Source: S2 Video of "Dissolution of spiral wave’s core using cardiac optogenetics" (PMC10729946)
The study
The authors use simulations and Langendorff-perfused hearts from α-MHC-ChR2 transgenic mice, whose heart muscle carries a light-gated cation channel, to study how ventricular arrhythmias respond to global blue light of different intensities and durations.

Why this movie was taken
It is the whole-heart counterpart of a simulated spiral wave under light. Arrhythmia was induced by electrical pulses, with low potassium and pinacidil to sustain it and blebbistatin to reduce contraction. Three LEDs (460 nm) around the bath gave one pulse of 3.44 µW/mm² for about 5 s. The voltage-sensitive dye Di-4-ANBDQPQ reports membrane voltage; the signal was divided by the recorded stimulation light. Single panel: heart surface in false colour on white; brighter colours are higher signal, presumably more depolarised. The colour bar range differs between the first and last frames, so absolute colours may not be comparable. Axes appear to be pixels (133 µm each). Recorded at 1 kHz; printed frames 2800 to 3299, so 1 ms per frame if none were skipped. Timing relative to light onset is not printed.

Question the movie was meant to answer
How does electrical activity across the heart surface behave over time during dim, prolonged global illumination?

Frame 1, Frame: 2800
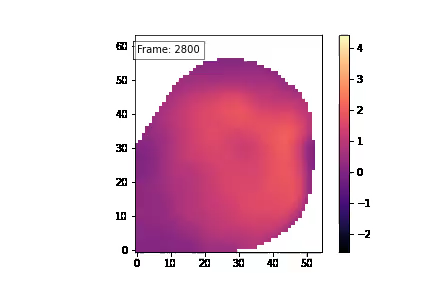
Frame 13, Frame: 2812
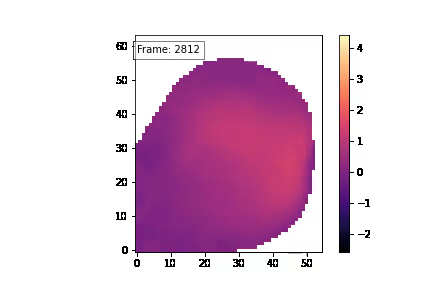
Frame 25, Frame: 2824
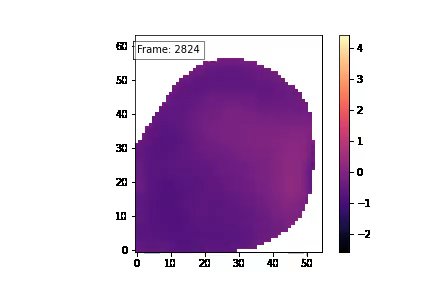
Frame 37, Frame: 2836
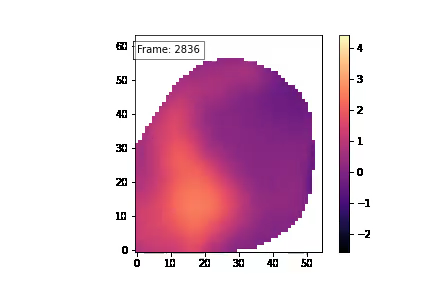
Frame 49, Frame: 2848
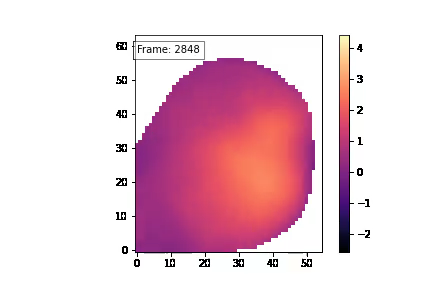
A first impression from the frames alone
Two-beat, possibly out-of-phase alternation: the late flank and the central wall take turns as the strongest site. Seen: the late flank is the hot spot at clock 2899, 2999-3001 and 3099, when the central wall is weak. The central or lower wall is strongest at about 2848, 2942, 3056 and 3142, when no separate late-flank peak stands out. The opening frame at 2800 resembles the 2899 pattern. The kymograph shows the same strong-weak sequence in the central wall. Similar maps therefore return about every 100 ms, or every second beat. The notes describe amplitude alternation in the centre only. Inference: this could be spatially discordant alternans, or a period-two change of route with every second wave reaching the late flank through hidden tissue. From other work, alternans creates repolarisation gradients that favour wavebreak and failure. The run is only about seven beats long, and the 2936 wave also had an early late-flank rise, so the pattern is imperfect.

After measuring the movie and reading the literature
Two heart regions take turns, beat by beat
In the last seven beats of one light-treated mouse arrhythmia, the middle of the heart surface and its far edge rise and fall in opposite step, partly because the wave reaches the edge later on every second beat.

Some needed tests could not be run: there are no raw data, no deep-wall recording, no unlit control of this heart and only seven beats. One test failed: whole-surface autocorrelation does not favour two beats over one.

In a reentrant arrhythmia each patch of muscle is re-excited by a returning wave, and its response depends on how long it has rested. The first reader suspected that the central wall and the late flank take turns as the strong site.

I converted colours to signal, joined the two colour ranges, bridged a three-frame flash and subtracted a 50 Hz ripple. The centre is larger than the flank on 4 of 4 odd beats and the flank is larger on 3 of 3 even beats, also in raw traces. Smoothing over 20 ms keeps the alternation but leaves the flank larger on only 1 of 3 even beats, and the lower centre is never weaker than the flank. So the two regions do alternate in opposite step, but the flank is not the strongest place on the surface.

Timing is informative. The wave reaches the flank 18, 12 and 19 ms after the left wall on even beats and 8-11 ms on odd beats; beat 4 differs little from beat 1. Flank intervals alternate strictly; central ones have a tie. Peak size follows the preceding interval in 76% of mapped pixels (r above 0.5), yet two central beats with equal intervals differ. On two of three even beats central upstrokes are shallow. I infer roughly period-two reentry with alternating delay or route (about 55%). Action-potential-duration alternans is not shown, and restitution, block and hidden paths are untested.

Ripple is too small to explain it. Tip position alone fails on beats 2-4 but fits beat 6. Maps four beats apart are the most alike, so a longer cycle remains possible.

The other movie is a simulation with steady intervals. The paper never mentions alternation and calls the core stationary, but plots it: Fig 3C is this recording, and Fig 3B, another recording, shows a two-beat pattern in light, weaker after and faint before. Fig 2E skips beat 5. Figs 4 and 5 were not opened.

Biasci and colleagues showed that dim light enlarges alternans in ChR2 hearts, but spatially concordant in 8 of 8. What is left as new is one opposite-phase example in native reentry. Whether light caused it, or it helped end the arrhythmia, is untested; the deposited recordings could decide.

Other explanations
1. Core meander, on or below the surface (about 23%). For: beat 6's tip (38.5, 32) comes nearest the centre, where the peak is lowest. Against: tips on beats 3 and 4 almost coincide, (34, 43) and (33, 39), with opposite maps; on beat 2 the tip is far away and the centre is weak. Printed tips are the authors' detections, and none is printed on the heart for beat 1. A hidden alternating path overlaps with the best explanation.

2. Chance or a longer (four-beat or quasi-periodic) cycle (about 13%). For: lag-4 similarity 0.72, seven beats only, irregular beats before. Against: 7/7 beats in amplitude, 6/6 changes in flank timing, and a similar rhythm in Fig 3B. The MAP electrode (Fig 2D) has troughs deep, shallow, deep on beats 4-6, but beat 7 is deep again rather than shallow (beat matching by a 1342 ms offset is inference).

3. Motion, limb edge or display (about 6%). For: the flank lies at the heart edge; the flash hits beat 3. Against: the opposite sign is also in the interior, and delays alternate.

4. 50 Hz ripple against a 50 ms cycle (about 3%). Possible in principle (100 ms is five ripple cycles). Against: ripple about 0.16 versus central changes of 0.6-1.5; its phase is stable within about 3 ms across the movie; removing it does not weaken the flank pattern.

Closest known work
Nearest, opened at passages: PMC9054908 (Biasci 2022). Same: ChR2 mouse hearts, dim whole-heart light, larger beat-to-beat oscillation, linked to self-termination. Differs: paced or feedback-mimicked one-dimensional circuits, 0.153 mW/mm², alternans spatially concordant in 8 of 8 hearts. What is left as new: one native-reentry recording in which two regions alternate in opposite phase under dim light.
Opened at passages: PMC4935945 (Vandersickel 2016): simulated block of every second wave that spreads and ends a spiral; no light, no heart recording.
Not opened, abstract openings only: PMC3390356 (oscillating cycle length gives transient discordant alternans), PMC5655020 (discordant alternans in rabbit heart), PMC11458432 (alternans maps and spirals in engineered tissue), PMC7840178 (simulated spiral drift in dim light, same group), PMC8887927 (tachycardia with alternating QRS).

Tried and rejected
Whole-surface autocorrelation: no two-beat preference. Fixed-window activation maps mis-assigned upstrokes; replaced by local detection. APD50 alternation: not consistent between raw and ripple-removed data. Lag-1 versus lag-2 map difference: p = 0.09. Ripple, rescale and flash as sole causes: rejected. Tip position as sole cause: rejected for beats 2-4, possible for beat 6. Fig 2 and 3 strips and the MAP were judged by eye; the figure files were not available to the script.

